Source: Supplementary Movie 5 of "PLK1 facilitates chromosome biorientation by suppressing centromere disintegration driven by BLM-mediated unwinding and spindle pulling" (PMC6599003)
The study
The authors block PLK1 in cultured human cells, mainly hTERT-immortalised RPE1, with the small-molecule inhibitor BI2536, and ask how chromosome alignment depends on PLK1 and on two DNA-binding proteins, the translocase PICH and the helicase BLM.

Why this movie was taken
It is one of three (Movies 4 to 6) comparing BI2536-treated RPE1 cells given control, PICH or BLM siRNA. The file's caption does not say which; from the order in the text, this is probably the PICH knockdown. Grey shows DNA, most likely the live dye SiR-DNA. One widefield fluorescence panel; the general protocol took z-stacks of 5 to 10 planes, 2 µm apart, and kept in-focus planes. The printed clock runs from 00:00 to 07:07, read as h:min, about 7 min per frame. No scale bar is visible in the frames seen.

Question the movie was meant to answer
With PLK1 inhibited and this siRNA treatment, how are the chromosomes of mitotic cells arranged over time, and how long does each arrangement last?

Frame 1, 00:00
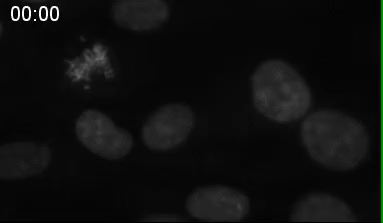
These RPE1 cells are being filmed for their DNA alone, so chromosome arrangement has to stand in for a spindle we cannot see. Normally, a cell entering mitosis condenses its chromosomes, separates its centrosomes into two spindle poles, and attaches sister kinetochores to opposite poles, which brings the chromosomes to a metaphase plate. PLK1 supports centrosome maturation and separation as well as stable kinetochore attachment, so in other work its inhibition often leaves chromosomes around a single pole, held in mitosis by the spindle checkpoint. PICH, a translocase that prefers DNA under tension, and the helicase BLM are best known on ultrafine DNA bridges in anaphase. Here BI2536 blocks PLK1 while one siRNA, probably against PICH, tests whether such a protein shapes chromosome alignment before anaphase.

One cell is already in mitosis: its chromatin is compacted into bright, separate-looking arms, with no smooth nuclear outline. The chromosomes form a ragged arc open on one side, with small pieces lying apart, so they are not aligned in a plate. The hollow may surround an unseparated pole, but a tilted or early prometaphase array could look similar, and when this cell entered mitosis is unknown. Its neighbours have smooth, dim, oval nuclei, typical of interphase.

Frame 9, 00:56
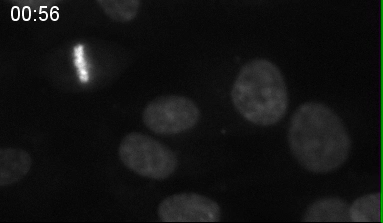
The mitotic cell has brought its chromosomes to a metaphase plate, so its spindle almost certainly has two opposed poles; this makes my earlier suggestion of an unseparated pole unlikely. Most chromosomes gather into a rough bar by 00:07, but a few stay beside it, probably near a pole, and at 00:14 a dim piece also lies on the opposite face, as expected with two poles. These stragglers dwindle to a small piece at 00:28 and are no longer visible at 00:35, consistent with transport along microtubules to the equator, probably by kinetochore motors such as CENP-E. The plate is narrow and straight at 00:42, thickens at 00:49 and is narrow again at 00:56. A narrow plate is expected when sister kinetochores are under balanced pull; its brief thickening could be uneven pull or a less edge-on view.

So in this cell, alignment is possible despite BI2536, perhaps through residual PLK1 activity or because of the knockdown; one cell cannot separate these. Anaphase has not begun after at least 56 min in mitosis, long for RPE1, which suggests the checkpoint is still unsatisfied.

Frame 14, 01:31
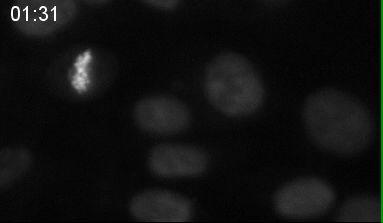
The mitotic cell holds its chromosomes at the spindle equator but does not start anaphase, and by the end the plate loses its tight order. From 00:56 to 01:24 the plate stays compact, bending slightly at 01:10 and straightening again by 01:17, as expected when kinetochore microtubules keep pulling from two poles. At 01:31 it is broader, kinked and lumpy, widest toward one end, yet no sister sets have separated.

Some kinetochores may be losing stable attachment, which would fit weak PLK1 activity, since in other work PLK1 helps stabilise these attachments. Sister chromatids could also be starting to come apart under prolonged pulling (cohesion fatigue), but DNA alone cannot show this. A tilting spindle would also broaden the plate, so one frame does not establish disorganisation.

The tight plate lasted about 28 min, and the cell has spent at least 91 min in mitosis, so the checkpoint is probably still blocking APC/C-Cdc20.

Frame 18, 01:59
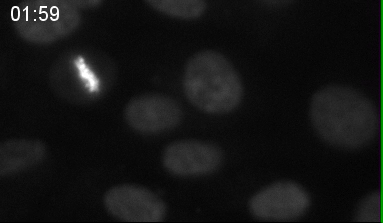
The mitotic cell keeps its chromosomes at the equator and still does not enter anaphase. The broad, kinked array of 01:31 is a compact bar again by 01:38 and stays one through 01:59, with slightly uneven edges but no stragglers. That quick recovery weakens my earlier suggestion of cohesion fatigue, because sisters that have come apart would not be expected to re-form a tight plate; a brief spindle tilt or a short-lived loss of balanced pull fits better.

The plate also swings back and forth, ending clearly oblique at 01:59, so the whole spindle is probably turning, perhaps pulled by cortical dynein on astral microtubules. Kinetochore attachments must be holding well enough to carry the chromosomes with it.

Apart from the 01:31 lapse, alignment has now lasted about an hour, within at least 119 min of mitosis. Probably a few attachments, too weak or unstable to silence the checkpoint, keep the cell waiting, but DNA alone cannot show them.

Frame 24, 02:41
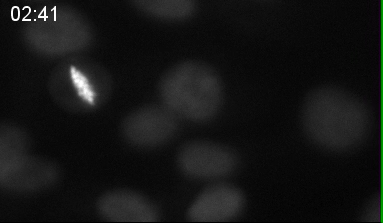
The mitotic cell stays arrested with its chromosomes aligned, so opposing kinetochore pulls still balance at the equator. The plate loosens at 02:06, showing a darker gap between chromosome masses, but is narrower by 02:13. A small lump, probably a chromosome or part of one, juts from one end at 02:20 and is no longer distinct by 02:34, suggesting that small departures are still corrected. By 02:41 the plate is compact with tapered ends, and no sister sets have separated. Its angle has barely changed, so the earlier turning has largely stopped.

Alignment has now been kept for about an hour since 01:38, and mitosis has lasted at least 161 min. In other work, PLK1 helps remove cohesin from chromosome arms, so its inhibition may leave extra cohesin that resists cohesion fatigue. If PICH is the protein depleted, its loss might also help preserve the plate, but that needs the control-siRNA cells. A persistent checkpoint signal remains the likeliest cause of the delay.

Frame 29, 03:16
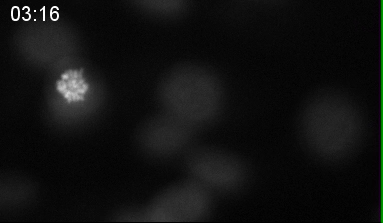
The mitotic cell loses its edge-on plate without entering anaphase: either its spindle tips until the plate is seen face-on, or the plate starts to collapse. The bar widens slightly at 02:48 and splays at one end by 02:55. From 03:02 it is a ragged disc of still-condensed chromosomes, and it is a compact round cluster by 03:16.

Tipping is plausible because a neighbour's nucleus moves toward the mitotic cell and lies partly beneath or above it by 03:09. The neighbour may be pushing or lifting the rounded cell, and the increasingly blurred interphase nuclei fit a higher focal plane. However, the disc is narrower than the bar was long, which simple tipping of an unchanged circular plate would not predict. Chromosomes may therefore also be losing balanced pull, through failing attachments or damaged centromeres.

The edge-on plate had lasted about 70 min since 01:38. Mitosis has now lasted at least 196 min, and only a return to a tight bar would clearly favour tipping.

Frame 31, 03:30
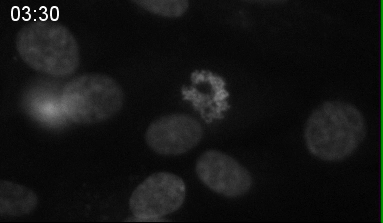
A second RPE1 cell has now entered mitosis, giving a fresh test with a better-defined start. Its nucleus still looks round and smooth at 03:23, though too blurred to show early condensation; by 03:30 its chromosomes are distinct, ragged threads around an off-centre hollow, with no nuclear outline. Nuclear envelope breakdown therefore probably fell near this interval. Normal early prometaphase cells can arrange chromosomes in a ring around the forming spindle, but a single unseparated pole could also leave a hollow, so the next frames must decide.

The first cell's chromosomes remain condensed in a lumpy, broader cluster at 03:23, without a bar or separated sister sets. At 03:30 this cell is far out of focus while its neighbours, including the one that moved in, are sharp. It therefore sits above the monolayer, which supports lifting and makes spindle tipping plausible without excluding plate collapse. Its arrest has lasted at least 203 min, but its arrangement can no longer be read.

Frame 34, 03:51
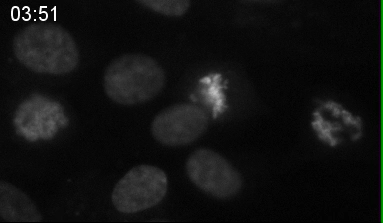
The second RPE1 cell has turned its prometaphase ring into a rough metaphase plate, so its hollow was probably a normal early stage around a bipolar spindle rather than an unseparated pole. The ring narrows at 03:37. By 03:44 most chromosomes gather in a ragged bar with stragglers on both sides, and by 03:51 only a small piece lies clearly apart. This cell has aligned within about 20 to 30 min of probable envelope breakdown despite BI2536, so the first cell, whose entry was not seen, was not an isolated exception.

A third cell enters mitosis: its chromatin coarsens at 03:37, its outline breaks up at 03:44, and its chromosomes form a ragged ring by 03:51, placing nuclear envelope breakdown probably near 03:37 to 03:44.

The first cell is probably leaving mitosis without dividing. It returns to focus as the neighbour moves away, and by 03:44 the faint rounded cell outline that surrounded its plate is gone, as expected if it flattens. By 03:51 its chromatin is one lumpy disc, wider than the second plate is long and less than half as bright as its earlier plate at the peak. Its summed DNA signal is about unchanged, so spreading fits better than a division missed while it was blurred. Slippage, with cyclin B falling below the level that keeps mitosis going, would explain this; DNA alone cannot show the cyclin.

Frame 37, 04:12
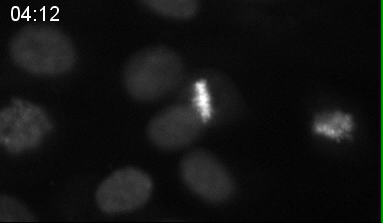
The second and third cells are both pulling their chromosomes to the spindle equator, so three cells have now aligned despite BI2536. The second cell's plate narrows at 03:58, with arms trailing from both faces, broadens briefly at 04:05, and is a tight, straight bar at 04:12, about 42 to 49 min after probable envelope breakdown. The brief widening could be spindle tilt or unbalanced pull. The third cell aligns in roughly the same time: one looped, chromosome-like piece lies outside its collapsing ring at 03:58, a rough bar forms by 04:05, 21 to 28 min after probable envelope breakdown, and a broad plate without clear stragglers follows at 04:12. Neither cell has entered anaphase.

The first cell's chromatin keeps spreading and dimming as one mass, with no rounded cell outline around it. Its folds look crisper at 03:58 to 04:05, mainly because it is in better focus, and soften again by 04:12. A mass that widens while its summed DNA signal stays about the same until it nears the field edge fits decondensation in a flattening cell better than chromosomes scattering inside a rounded, arrested one, so mitotic slippage remains the likelier reading. No smooth nuclear outline has formed yet.

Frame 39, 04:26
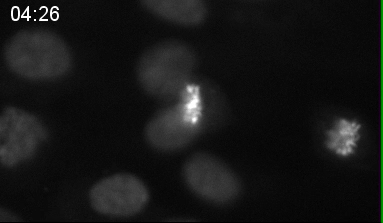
The first cell continues to leave mitosis without dividing: its chromatin becomes a smoother, folded mass, about as dim and broad as an interphase nucleus by 04:26. That favours decondensation and mitotic slippage, in which cyclin B drains away despite the checkpoint. In other work PLK1 helps maintain checkpoint signalling, in RPE1 cells together with MPS1 [PMC4728306], so BI2536 might shorten the arrest. Blur also softens the texture, but only one mass is present, with no sign of a second daughter nucleus.

The second cell's plate broadens at 04:19 and stays thick and lumpy at 04:26, yet no sister sets move apart, so anaphase has not begun. A tilted spindle or loosened kinetochore pull would fit; its tight bar lasted less than about 14 min.

The third cell's broad plate rounds into an oval cluster with arms pointing outward, no longer than the plate was. This fits a plate turned partly face-on better than dispersal, though a still-immature plate losing order remains possible.

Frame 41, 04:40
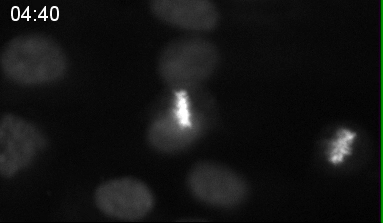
The second and third cells both show edge-on plates again, so their spindles are still balancing chromosomes between two poles despite BI2536. The second cell's thick, lumpy plate is a narrow bar by 04:33 and stays tight at 04:40. Recovery within about 7 min argues against sustained cohesion loss and fits spindle tilt or briefly uneven pull. The bar leans in opposite directions in the two frames, so the spindle is probably also rotating.

The third cell's chromosomes remain a broad cluster at 04:33, then form an oblique, still ragged bar at 04:40. This supports my face-on reading, although a late-maturing plate tightening would look similar. Neither cell has separated sister sets, after roughly 70 to 77 and 56 to 63 min in mitosis respectively, so checkpoint inhibition of APC/C-Cdc20 probably continues.

The first cell's chromatin stays dim, broad and mottled without recondensing, consistent with mitotic exit, but focus changes limit what its texture can show.

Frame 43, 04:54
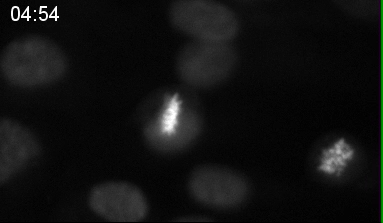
The second cell still holds its chromosomes at the equator, 84 to 91 min after probable envelope breakdown, so opposing kinetochore pulls remain balanced there. Its plate has stayed an edge-on bar since 04:33. Arms fork from one end at 04:47 and the bar is slightly thicker at 04:54, but no sister sets move apart. The lean that reversed by 04:47 then holds, so the spindle has largely stopped rotating.

The third cell loses its bar again: its plate broadens at 04:47 and is a looser, dimmer cluster with gaps between chromosomes by 04:54. The cluster is only about as wide as the bar was long, and a face-on plate would look dimmer because less DNA overlaps along the line of view, so renewed spindle tilt fits. Yet this bar was never tight, so poorly stabilised attachments letting chromosomes drift remain a real alternative.

The first cell's chromatin looks smoother still, in keeping with mitotic exit.

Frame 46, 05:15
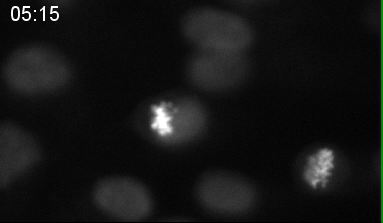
The second cell's metaphase plate starts to lose order without anaphase, about 105 to 112 min after probable envelope breakdown. Its spindle turns again by 05:01, reversing the plate's lean while the bar stays tight. By 05:08 chromosome arms splay from both ends, and by 05:15 the bar is a shorter, thicker, X-shaped mass with small, dimmer pieces to one side. Tilting a round plate would widen it without shortening it, so chromosomes are probably leaving the plate's rim, through weakened attachments or local cohesion loss. A neighbour's blurred nucleus overlapping this cell could also be disturbing the spindle, and the earlier broadening was reversed, so collapse is not yet established. This edge-on plate lasted about 30 min.

The third cell's chromosomes narrow into a ragged oblique bar by 05:01, then widen to an oval by 05:15, with no sister sets separating after 91 to 98 min. That repeated cycling favours a rocking spindle over steady dispersal, though the plate remains loose.

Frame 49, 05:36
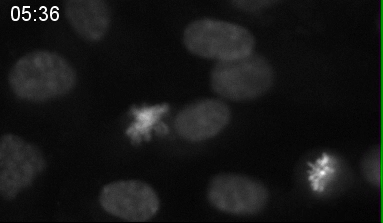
The second cell loses its metaphase plate without anaphase and is probably beginning to leave mitosis, about 126 to 133 min after probable envelope breakdown. The shortened mass of 05:15 forks by 05:22, with a dimmer arm reaching out from one end. By 05:29 its chromosomes are loosening, and by 05:36 they form a star of arms spread in several directions, while their peak brightness falls by about a third. The faint rounded outline of the cell fades over the same frames and is gone by 05:36, although the third cell keeps its own under the same focus. Losing the rounded shape as the chromosomes spread is what mitotic exit would produce. The arms are still condensed, so this would be an early step, and scattering through failing kinetochore attachments or cohesion fatigue could have come first; DNA alone cannot separate these. The neighbour's nucleus has drawn clear without the plate recovering, which makes its pressure a weaker explanation.

The third cell tightens into an oblique bar at 05:22, then loosens again, with arms bristling outward by 05:36. Its axis persists, so it still keeps a rough plate after 112 to 119 min, more weakly ordered than a mature metaphase.

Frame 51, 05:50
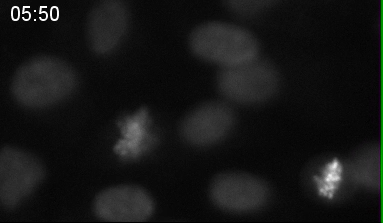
The second cell does not rebuild its plate, 140 to 147 min after probable envelope breakdown, and may be starting to leave mitosis without division. Its scattered arms are still distinct at 05:43, but by 05:50 they merge into a broad, dimmer, elongated mass, with no separated sister sets. Early slippage, with falling cyclin B letting chromosomes decondense, would fit. However, the interphase nuclei blur at the same time, so the focal plane has shifted and softened arms alone cannot show decondensation. The elongation could also mean that kinetochore pull is partly regrouping the chromosomes, though the mass is far from a tight bar.

The third cell still holds a rough plate after 126 to 133 min. Arms bristle from one face at 05:43, then the chromosomes draw into a narrower oblique bar by 05:50, still ragged on that face. This repeated recovery implies that its two-pole pull persists and argues against widespread cohesion loss, while the lack of anaphase fits a continuing checkpoint signal.

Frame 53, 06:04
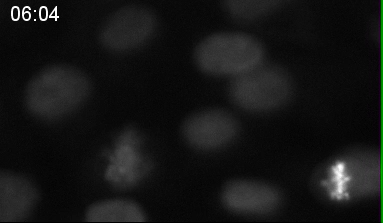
The second cell is probably slipping out of mitosis without dividing, 154 to 161 min after probable envelope breakdown. Its chromosome mass dims steadily through 05:57 and by 06:04 is broader, nearly as faint as the interphase nuclei, with only blurred folds and no separated sister sets. The third cell's arms stay sharp and bright, so a field-wide focus shift is a poor explanation, which strengthens decondensation over the regrouping I considered earlier. The second cell could still have moved out of focus alone, and no smooth nuclear outline has formed. Slippage would imply that cyclin B is falling; gradual loss of this kind is known from other checkpoint-arrested cells.

The third cell restores its plate again after 140 to 147 min: its chromosomes broaden at 05:57, then draw into an upright, narrower bar by 06:04, with arms still projecting from both faces. Two-pole pull therefore persists without anaphase, even as a neighbour's nucleus moves in to overlap the cell.

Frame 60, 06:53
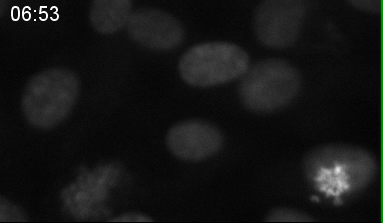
The third cell now loses its plate without anaphase, 189 to 196 min after probable envelope breakdown. Its chromosomes stay in a ragged bar through 06:18, broaden from 06:25, and form an open rosette with gaps between arms by 06:39. Spindle tilt alone could reveal such a face, as before, but small, dimmer pieces lie beyond the rim from 06:46 and one is clearly detached by 06:53. That suggests some chromosomes, or single chromatids freed by cohesion fatigue, are escaping balanced pull; DNA alone cannot distinguish these. The main cluster remains bright and condensed, so this is not evident mitotic exit.

The second cell's chromatin keeps spreading as one lobed mass, about as dim as the interphase nuclei, 203 to 210 min after probable envelope breakdown. It shows ragged, thread-like texture when the interphase nuclei sharpen at 06:11 and again by 06:46 to 06:53, so decondensation is incomplete and no smooth outline is visible. Yet its dimness persists when focus improves, its area has roughly doubled since 05:43, and no rounded cell outline has returned. That still favours mitotic slippage into a single, irregular nucleus over a continuing arrest with scattered chromosomes, though a nuclear-envelope marker would be needed to prove it.

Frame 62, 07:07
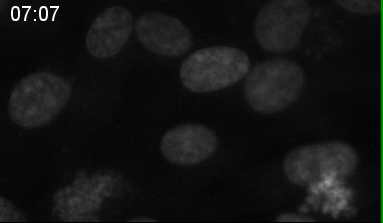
The third cell probably begins to leave mitosis without anaphase, 203 to 210 min after probable envelope breakdown. Its rosette opens into a wider, dimmer, looser cluster with gaps inside and pieces at the rim, and at 07:00 the faint rounded outline of the cell is no longer seen where the neighbour's nucleus draws clear. The second cell took the same first steps. A focus change adds some blur, and chromosomes scattering within a still-arrested cell remain possible over so short a time.

The second cell's chromatin stays a dim, lobed mass with thread-like texture after 217 to 224 min. Sharper focus does not restore its brightness, so partial decondensation during slippage fits better than defocus, although no smooth outline is visible.

Overall, these cells align despite BI2536, keep rough plates for about 1.5 to 3 h, then lose them in sequences that lead, or seem to lead, out of mitosis with no sister separation seen. In the companion movie that is probably the control-siRNA cell, chromosomes leave the plate toward both poles within about 20 to 30 min of alignment and stay condensed in a rounded cell. That pattern is not seen here, which fits the knockdown protecting alignment. In PLK1-inhibited cells, PICH and BLM are reported to unwind centromeric DNA that spindle pull then disrupts [PMC6816413].

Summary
In mitosis, two spindle poles pull sister kinetochores in opposite directions and bring chromosomes to the equator. Unattached or poorly attached kinetochores keep the checkpoint on, blocking APC/C and anaphase. PLK1 normally supports pole separation and stable attachment; it also keeps PICH and BLM from unwinding centromeric DNA, which spindle pull can then tear apart [PMC6816413].

Here, three RPE1 cells align despite BI2536, so their spindles are almost certainly bipolar. The first, already mitotic at 00:00, forms a rough bar by 00:07 and a narrow plate by 00:42, loses its edge-on plate from 02:55 to 03:16, and by 03:44 to 03:51 has lost its rounded outline while its chromatin spreads and dims. The second breaks down its envelope near 03:23 to 03:30, has a ragged bar by 03:44 and a tight one by 04:12, then opens its plate between 05:08 and 05:36, losing its rounded outline and dimming into a lobed mass. The third enters mitosis near 03:37 to 03:44, keeps a fluctuating rough plate from 04:05 to about 06:18, forms a rosette with a detached piece by 06:53, then spreads by 07:07. No anaphase is seen; prolonged checkpoint arrest followed by mitotic slippage fits best. Interphase neighbours keep their smooth nuclei and move about.

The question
Chromosomes go from a prometaphase ring to a rough plate within about 15 to 30 min of envelope breakdown in the two cells with a known start. Rough plates then last, with brief lapses, about 2.8 h in the first cell (02:41 shows a tight bar), 1.4 to 1.5 h in the second (04:26 shows a lumpy phase) and 2.2 to 2.5 h in the third (05:36). What follows is one spreading mass per cell: a disc in the first (03:51), a star and then a lobed mass in the second (05:36, 06:53), an opening rosette in the third (07:07). In the first two it leads to probable mitotic exit; the third reaches this stage only as filming ends.

In the companion movie that is probably the control, a cell reaches a bar but has chromosomes displaced toward both poles about 20 min later. They form a figure-eight-like pattern and stay condensed for more than 2 h. No such polar groups form here, which fits the knockdown preserving alignment. Few cells, an unlabelled siRNA, spindle tilt and focus changes limit this.

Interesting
1. Plates last for hours without the polar displacement seen in the probable control. PICH loss could spare centromeres from BLM unwinding. I am fairly confident of the difference and less sure of its cause. Live centromere and PICH labels, chromosome spreads and siRNA-resistant PICH would test it.

2. Plates repeatedly broaden and recover within about 7 to 14 min, and bars change angle, as in the second cell from 04:26 to 04:40. The spindle may rock, or kinetochore pull may be briefly uneven. I am moderately confident of the rotation. Tracking tubulin and both poles in three dimensions, with and without dynein inhibition, would separate these.

3. The first and second cells probably slip out of mitosis undivided: each loses its rounded outline while its chromatin spreads and dims as one mass, as cells in the companion movie that is probably the BLM knockdown also do (04:26 and 06:53 here). I am fairly confident for these two and unsure for the third. Cohesion fatigue, known to scatter chromosomes in long metaphase arrests [PMC3149067], could contribute to the detached piece at 06:53. Cyclin B1 and lamin reporters, filmed longer, would decide.

